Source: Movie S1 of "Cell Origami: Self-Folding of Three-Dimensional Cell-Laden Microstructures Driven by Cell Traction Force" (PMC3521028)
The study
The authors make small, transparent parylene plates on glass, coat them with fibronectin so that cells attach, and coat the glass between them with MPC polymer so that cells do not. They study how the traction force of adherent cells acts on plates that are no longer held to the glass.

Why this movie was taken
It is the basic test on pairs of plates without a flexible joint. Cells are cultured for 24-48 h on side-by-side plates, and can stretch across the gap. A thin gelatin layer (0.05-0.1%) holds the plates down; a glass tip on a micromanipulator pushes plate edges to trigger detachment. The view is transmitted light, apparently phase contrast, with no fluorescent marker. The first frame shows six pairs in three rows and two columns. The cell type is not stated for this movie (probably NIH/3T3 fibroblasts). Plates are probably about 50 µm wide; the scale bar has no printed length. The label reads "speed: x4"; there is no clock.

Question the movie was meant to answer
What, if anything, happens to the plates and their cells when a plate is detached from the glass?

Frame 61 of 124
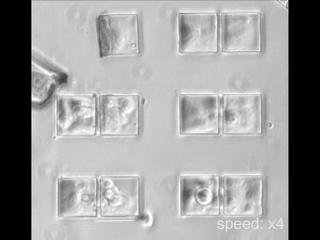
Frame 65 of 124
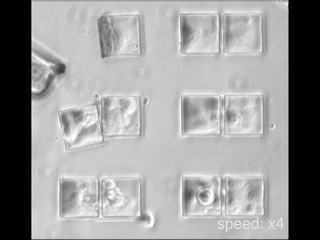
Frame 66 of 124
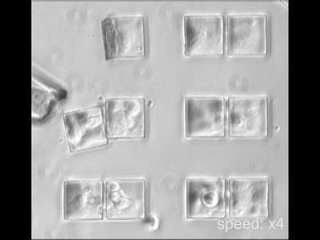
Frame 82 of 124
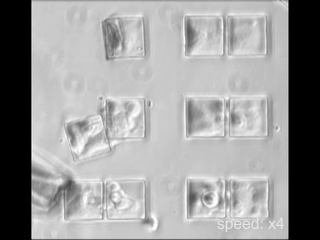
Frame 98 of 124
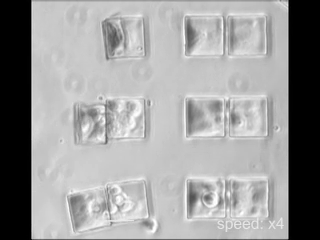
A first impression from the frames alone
Sliding loose and folding are separate steps; a displaced plate can sit flat, tethered, for many frames. Seen: the middle-left plate slides at about 62, and by 71 a stretched web joins it to its neighbour, yet it stays flat and the web does not visibly shorten until a nudge at 93-94. It then aligns and rises within a frame or two. The bottom-left pair slides at 90-91, sits flush but flat to 102, and lifts only after being pushed again. The top-left plate swings into line before or while it lifts. Inference: two gates may act. One is geometric: a flush shared edge may be needed as a fulcrum, because a corner contact gives traction a poor folding moment arm. The other is residual gelatin peel adhesion, which resists lifting but allows sliding. The bottom-left pair, flush but flat, shows that alignment alone is not enough. This behaves like a mechanical latch that holds cell tension until tripped.

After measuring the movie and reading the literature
Nudged plates can stall flat until nudged again
In this movie all three cell-covered plates that were pushed sideways lay still and flat, with cells still bridging to the next plate, and folded up only after a later push, perhaps because they were still partly stuck to the glass.

Cells stretched between two small plates pull them together. The paper says a pushed plate is dragged to its neighbour and then rotates about the touching upper edge, because the cells pull only on its top face. The first reader noticed that sliding and folding can come apart in time.

What is untested comes first. The adhesive under the plates is invisible here, so no cause is shown, and the decisive test (gelatin-free plates set at chosen angles) cannot be run on these files.

What is seen: in 3 of 3 pushed pairs the plate slid, lay flat, and folded only after a later push; 5 of 8 displacing pushes produced no fold. The middle-left plate held its angle to 0.1 degree from frame 73 to 92, then folded within about three frames of being touched at 93-94. The bottom-left was still from 92 to 101 and folded after the push at 102-105. Unpushed plates that could be tracked in every sampled frame stayed flat (2 of 6); the rest look flat by eye.

Two details of the first report were wrong. The top-left plate is not a smooth contrast: it lay flat at 12-20 and needed a third push. And the bottom-left pair was about four degrees out of line, not flush. So in this movie every stalled plate was misaligned, which limits what it says about alignment.

Some evidence favours release over alignment. The top-left's last push made its misalignment worse, then it swung into line and rose. In Movie S3 a plate lay flat at about 5, 2 and 4 degrees and folded when a neighbour was pushed. That release was confounded by both plates moving, and the flat stay at 2 degrees lasted only four frames.

One case goes against generality. In Movie S4 a pushed plate kept tilting without a seen second push on itself (tracking poor from frame 27). The stall is therefore common here (4 of 5 plates tracked) but not obligatory.

The simplest account is partial detachment, about 70% likely by inference. It fits the paper's statement that gelatin adherence is critical, and a later paper in which enzymatic removal of alginate let plates fold within two minutes. Both gates acting together is not excluded.

The paper reports the slide-then-rotate order. The stalls and repeat pushes are absent from its text and from Figs 4, 5, S1, S3 and Table S1. The remaining novelty is small: a technical note on how these plates come free.

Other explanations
1. Both gates together (residual adhesion plus poor edge leverage), the first reader's view: about 17%. Not excluded; an edge contact is the paper's pivot.
2. Geometric gate alone: about 8%. For: stalls at 4-15 deg in 3 of 3 main-movie pairs, lifting at about 0-6 deg. Against: top-left flat at -4.9 deg while middle-left was already narrowing at -5.6 deg (one frame, tip touching); S3 flat for 4 frames at about 2 deg, a small sample.
3. Cells too relaxed until they re-contract: about 3%. Against: the top-left plate recoiled from -9.0 to -4.9 deg within two frames after a non-releasing push, one case.
4. Tip pinning the plate: about 1%. The tip is clear at 12 and 18 (top-left), 70-74 (middle-left), 98 (bottom-left).
5. Drift, frame repeats or tracking error: about 1%. Unpushed plates tracked in every sampled frame stay flat (2 of 6), and the stalls are seen by eye.

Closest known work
Nearest: PMC3521028 (source, opened): same slide-then-rotate order and adhesion condition. Left as new: the stall and repeat pushes in 3 of 3 pairs.
PMC5852161 (opened in passages): NIH/3T3 origami on alginate; folding completed within 2 min after alginate lyase, against 3 days on gelatin. Agrees that release sets timing; the passages read do not vary in-plane angle.
PMC6710780 (opened in passages): model of jointed plates and folding angle; the passages read do not treat substrate adhesion.
PMC11961693 and PMC9434652 (abstracts only): tissue folding triggered by weaker matrix adhesion; latch-and-spring model. Analogies only.

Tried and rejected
- Alignment as sole trip: disfavoured, not excluded.
- Top-left as no-stall contrast: rejected.
- Obligatory stall: rejected by S4.
- Pixel-difference test of web shortening: uninformative (about 5-6 grey levels in the web, similar on the plate, about 2 in background).
- Edge fits of the bottom-left pair: inconsistent.
- Right-column control: first run failed for several plates because the stage jumped between sampled frames; rerun partly succeeded.
- Speed or force: dropped, no clock.

